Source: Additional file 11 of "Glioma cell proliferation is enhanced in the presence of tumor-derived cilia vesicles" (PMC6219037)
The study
The authors made clones of a human patient-derived glioblastoma line, L0, that stably carry GFP-tagged full-length mouse Arl13b, inserted in the genome by piggyBac transposition. Arl13b is a small membrane-bound GTPase found in primary cilia, so the tag lets cilia be followed in living, proliferating tumour cells without staining.

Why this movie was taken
It is one of a set of time-lapse recordings of cilia in these clones; this one shows clone D4. Green is Arl13b:GFP, marking the cilium. Nuclei are labelled with the dye DRAQ5, presumably the dim red channel, although the paper does not state its display colour. Adherent cells in a glass-bottom dish, kept at 37 °C and 5% CO2, were imaged by epifluorescence on an inverted microscope with a 40× air objective. Single panel, one image every 5 min over 6.75 h; exposures 300 ms (GFP) and 40 ms (DRAQ5). Scale bar 5 µm; no clock is printed.

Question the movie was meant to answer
How do the shape, length and position of a glioblastoma cell's primary cilium behave over several hours?

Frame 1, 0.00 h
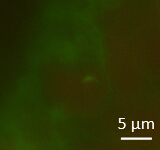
This glioblastoma cell appears to be in a non-dividing state with one short primary cilium: Arl13b:GFP is concentrated in a single slightly bent rod, roughly 2 to 2.5 µm long, lying over or beside the upper part of the nucleus, which shows as a dim DRAQ5 area. The rest of the fusion protein is spread faintly through the cell body and along its margin, leaving the nucleus comparatively dark. That fits a lipid-anchored GTPase made in excess of what the cilium holds, with the pool probably on plasma membrane and internal membranes.

A primary cilium is a microtubule axoneme grown from the mother centriole and sheathed in specialised membrane. In other cells, intraflagellar transport continually delivers and removes tubulin, so length reflects a balance of assembly and disassembly, and Arl13b supports ciliary membrane traffic and Hedgehog signalling. Cilia are usually resorbed or shed before mitosis, which makes their behaviour in proliferating tumour cells interesting.

The recording asks whether this cilium holds its length, bends, moves with its centriole, or releases material. Tilt out of the focal plane could shorten its apparent length, and overexpressed Arl13b can itself lengthen cilia, so this is a baseline for this clone rather than for untagged cells.

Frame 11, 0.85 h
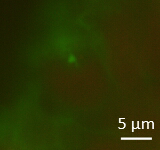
The bright part of the cilium has moved about 4 µm, from over the nucleus to its edge, while the nucleus shifted by only about 0.5 µm, so the cilium moved within the cell rather than being carried by it. About half of that shift came in the first 10 min and three quarters by 20 min, followed by slower drift along the nuclear border. The basal body may have been repositioned, as dynein pulling on microtubules and actomyosin flow do to the centrosome in other cells. Equally, the cilium may have swept about a base that stayed over the nucleus; the faint tail trailing back that way fits either, and no centriole marker decides.

The bent rod also became a brighter, compact body, about 1.2 µm across. Arl13b:GFP becoming more concentrated as the profile shortens fits a cilium that swung toward the optical axis and is now seen partly end-on. A swollen tip or resorption cannot be excluded in a single focal plane. No fragment separates from it.

The cilium now borders a diffuse Arl13b:GFP patch that has become more distinct, possibly Golgi or recycling endosomes clustered near the centrosome, though focus may contribute.

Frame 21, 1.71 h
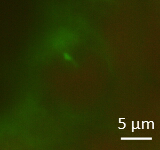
The cilium has largely settled beside the nucleus and now shows more of its length, which argues against the earlier possibility that it was being resorbed. The faint tail extended within about 15 min and then stayed, bringing the visible profile from about 2.4 to 3.2 µm. A gain that comes quickly and then stops fits tilt back toward the focal plane at least as well as steady axoneme assembly, though some growth is possible.

Arl13b:GFP remains uneven along it: the round body became an oval about 1.6 µm long, still much brighter than the thin tail. Because this asymmetry persists, tilt alone explains it less well; more membrane or Arl13b may be held at one end, as a bulged tip or a protein-rich base. Without a centriole marker, the ends cannot be assigned.

The bright end drifted under 1 µm, so the repositioning of the cilium has slowed. The neighbouring Arl13b:GFP patch persists, consistent with a pericentrosomal membrane pool, and no fragment is released.

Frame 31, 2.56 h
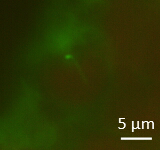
The cilium is now extending from one end: its thin Arl13b:GFP process lengthens progressively across the nuclear region from about 1.5 to nearly 5 µm, taking the whole profile from 3.2 to about 6 µm. This sustained gain of roughly 3 µm/h makes growth more likely than my earlier reading of the tail as mainly a change in tilt, though tilt may contribute. Tubulin delivery by intraflagellar transport could extend the axoneme; a thin membrane tube drawn from the cilium would look similar.

The bright end stays within about 0.7 µm beside the Arl13b:GFP-rich patch while it shrinks to about 1.2 µm and rotates, leaving a bend where the process begins. A stationary base with an advancing tip would look like this. The opposite layout is just as plausible: in another recording of this clone, a bright bulb is the free, swollen end of a cilium and the thin thread is the shaft that stays on the cell. On that reading the bright body is the tip and more of the shaft is coming into view. A centriole marker would be needed to decide. No fragment detaches.

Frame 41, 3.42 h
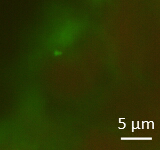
The cilium comes apart into two pieces. At 2.65 h the bright body turns back on itself while still joined to its thin process; by 2.73 h a strand of about 3 µm lies alone over the nucleus, more than 2 µm from the body. The strand then shortens to about 2 µm, and swings from steep to nearly flat by 3.08 h while its far end stays within about 0.5 µm. It fades to the limit of detection by about 3.3 h.

A fixed far end suggests the strand is held there. It may be ciliary shaft still rooted in the cell after losing a swollen tip, as in another recording of this clone, where a bright bulb leaves and a thin shaft stays. Or it may be a shed tube stuck to a surface. The bright body staying by the Arl13b:GFP-rich patch instead of floating off favours the second, so which piece keeps the base is unresolved. In fibroblasts, ciliary fission needs actin polymerisation inside the cilium (PMC8789910).

The body becomes a two-lobed rod about 1.8 µm long whose thinner end swings around the other lobe, then a compact wedge of about 1.2 µm, probably by folding or tilt. It drifts nearly 2 µm along the nuclear edge. The nucleus shifts about 1 µm, mostly in another direction, so this is largely the piece's own movement.

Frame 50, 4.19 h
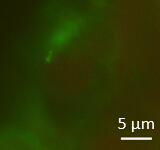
The bright ciliary piece persists as a short, mobile rod that keeps reorienting, without growing a new extension. Its visible length varies between about 1.3 and 1.9 µm, so it is probably holding its length, with the small late gain explained by tilt at least as well as by assembly.

The rod arches by 3.59 h, swings by almost a right angle between 3.67 and 3.76 h and turns back by 3.84 h, its centre jumping about 1 µm between some images. Straightening from the arch shows that earlier compact profiles could come from bending or tilt without tubulin loss. Primary cilia lack regular motile beating, so cytoskeletal forces at a basal body, contact with nearby surfaces, or loose tumbling of a piece that has lost its base could drive these swings.

The rod also shifts about 1.5 µm along the nuclear edge. The Arl13b:GFP-rich patch becomes somewhat more compact and shifts just under 1 µm in a similar direction, consistent with a membrane pool linked to the centrosome. By 4.10 h Arl13b is concentrated in the rod's end away from this pool.

A dim Arl13b:GFP spot or short streak reappears from 3.67 h at the far nuclear border, within about 1.5 µm of where the strand faded. It may be the strand drifting through focus, so the strand was not necessarily lost.

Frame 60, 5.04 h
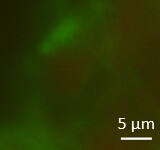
The ciliary rod moves about 1.7 µm toward the Arl13b:GFP-rich patch and probably leaves the focal plane as it tips upright. About two thirds of the shift comes in the first 15 to 20 min. The nearby nuclear border moves by only about 0.2 µm, so the rod moves within the cell rather than with it.

The rod flips between views: a spot at 4.27 h, a rod again at 4.36 h, a spot by 4.44 h, a short rod at a clearly different angle at 4.61 h, then a spot inside a halo and finally a diffuse disc about 2 µm across. Resorption should shrink the signal in place; here it comes back as a rod and later spreads, so tipping and defocus explain the fading better, though some shortening could be hidden.

The patch persists and now nearly touches the rod, which fits a pericentrosomal pool. Neither end can be assigned, and nothing visibly separates from it.

A dim Arl13b:GFP streak keeps appearing at the far nuclear border, up to about 2 µm long by 5.04 h, where the detached strand could have persisted; membrane at the border would look similar. The DRAQ5 outline draws in from that side, narrowing by about 1 µm without brightening, so the nucleus is probably turning or changing shape, not condensing.

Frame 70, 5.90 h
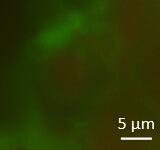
The bright ciliary rod can no longer be followed as a separate structure: it merges with the Arl13b:GFP-rich patch beside the nucleus, probably because it has moved next to this membrane pool while lying out of focus. At 5.21 h it sharpens briefly into a small rod at the end of the patch, which supports my view that the earlier disc was defocus rather than resorption. By 5.30 h the boundary has blurred, and afterwards the two form one continuous, diffuse band.

That band shortens and broadens by about 5.72 h, then has two lobes roughly 5 µm apart by 5.90 h. The patch is probably Golgi or recycling membrane being remodelled on microtubules. The farther, knob-like lobe could be the ciliary piece on the other side, but no visible track links them.

The streak at the far nuclear border becomes a thin, faint Arl13b:GFP line, reaching about 6 µm by 5.55 to 5.64 h and crossing part of the nucleus before it blurs. It could be the strand from the earlier break, extending again as a rooted shaft would, or a fold of membrane along the nucleus; one marker cannot separate these.

The DRAQ5 outline narrows further, to about 6 µm, without brightening or breaking up. The nucleus shows no sign of mitosis, so nothing here indicates disassembly for division.

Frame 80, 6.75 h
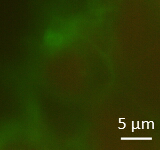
The Arl13b:GFP-rich membrane pool keeps remodelling beside the nucleus, and no distinct cilium re-emerges. The knob-like far lobe fades into a diffuse band by 6.07 h and does not return, which weakens my suggestion that it was the cilium. The opposite end sharpens into a hook that nearly closes as a ring at 6.15 h, blurs, arches again by 6.58 h, then draws in about 1 µm to a blunt, brighter body roughly 2.5 to 3 µm across at 6.75 h. That is too broad for the earlier rod in focus, so it is probably clustered Golgi or recycling membrane, perhaps with the cilium bent or upright within it.

A fine Arl13b:GFP line sharpens about 4 µm beyond the DRAQ5 border on the far side of the nucleus, probably plasma membrane at a cell margin or contact, so blur across the whole cell does not explain the missing rod well. It may sit at another height, and resorption remains possible. The thin line over the nucleus is no longer distinct. The nucleus keeps its narrowed, interphase-like outline. Overall, the cilium was mobile and flexible and split into a bright piece and a thin strand; its final length, and which piece kept the base, are unresolved.

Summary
A primary cilium is a membrane-sheathed microtubule shaft on a basal body, and Arl13b:GFP reports its membrane. This glioblastoma cell starts with one short cilium over its nucleus (0.00 h, about 2.4 µm). By 0.85 h its bright part had moved about 4 µm to the nuclear edge, by repositioning of the basal body or by sweeping about a fixed base. It then stayed near an Arl13b:GFP-rich patch, probably Golgi or recycling membrane around the centrosome.

From 1.71 to 2.56 h a thin process lengthened, taking the profile from 3.2 to about 6 µm. By 2.73 h the cilium had come apart into the bright body and a strand of about 3 µm. The strand swung about its far end and faded by about 3.3 h; dim streaks near that place came and went from 3.67 h, and a faint line reached about 6 µm by 5.64 h. The bright piece, 1.2 to 1.9 µm long, bent and swung until 4.19 h. By 5.04 h it was a diffuse disc beside the patch, and after 5.21 h the two could not be separated. The DRAQ5 outline narrowed from about 9 to 6 µm without brightening, and the nucleus stayed interphase-like to 6.75 h.

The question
The movie answers partly. Shape is flexible: the cilium is a bent rod at 0.00 h and a bright body with a thin tail at 1.71 h; after the break, the bright piece is a wedge at 3.42 h and arches and swings between 3.59 and 3.84 h. Position changes in steps, from over the nucleus (0.00 h) to its edge (0.85 h), then along that edge toward the membrane patch (3.42 to 5.04 h). Visible length rises from about 2.4 to 6 µm by 2.56 h, then drops abruptly as the cilium splits, leaving a bright piece under 2 µm. A single focal plane cannot separate slower growth or loss from tilt. Final length is unresolved, because no distinct cilium is visible at 6.75 h and the piece that kept the base is unknown. This is one cell overexpressing Arl13b, which itself lengthens glioma cilia (PMC10571910).

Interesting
First, the cilium separated within about 5 min (2.65 to 2.73 h). Either a swollen tip was cut from a thin, rooted shaft, as in another recording of this clone, or a membrane tube was shed from a bright base. The strand's fixed far end favours the first; the bright piece staying by the patch favours the second. I am fairly sure of the separation, unsure of polarity. Fast three-dimensional imaging with centriole and axoneme markers, with and without actin inhibitors, would test this.

Second, the Arl13b:GFP-rich patch became more compact and stayed near the bright piece as both shifted. It may be a centrosome-linked store supplying ciliary membrane, or simply overexpressed protein held in the Golgi. I am fairly sure of the association, unsure of supply. Golgi, Rab11 and centrin markers, photobleaching and endogenously tagged Arl13b would help.

Third, the bright piece swung by almost a right angle within about 5 min (3.67 to 3.76 h) and back in the next 5 min. Cytoskeletal forces at a basal body could turn it, contact could deflect it, or a detached piece could tumble. I am confident of the reorientation, not its cause. Tracking a centriole marker while inhibiting dynein or myosin II would distinguish these.

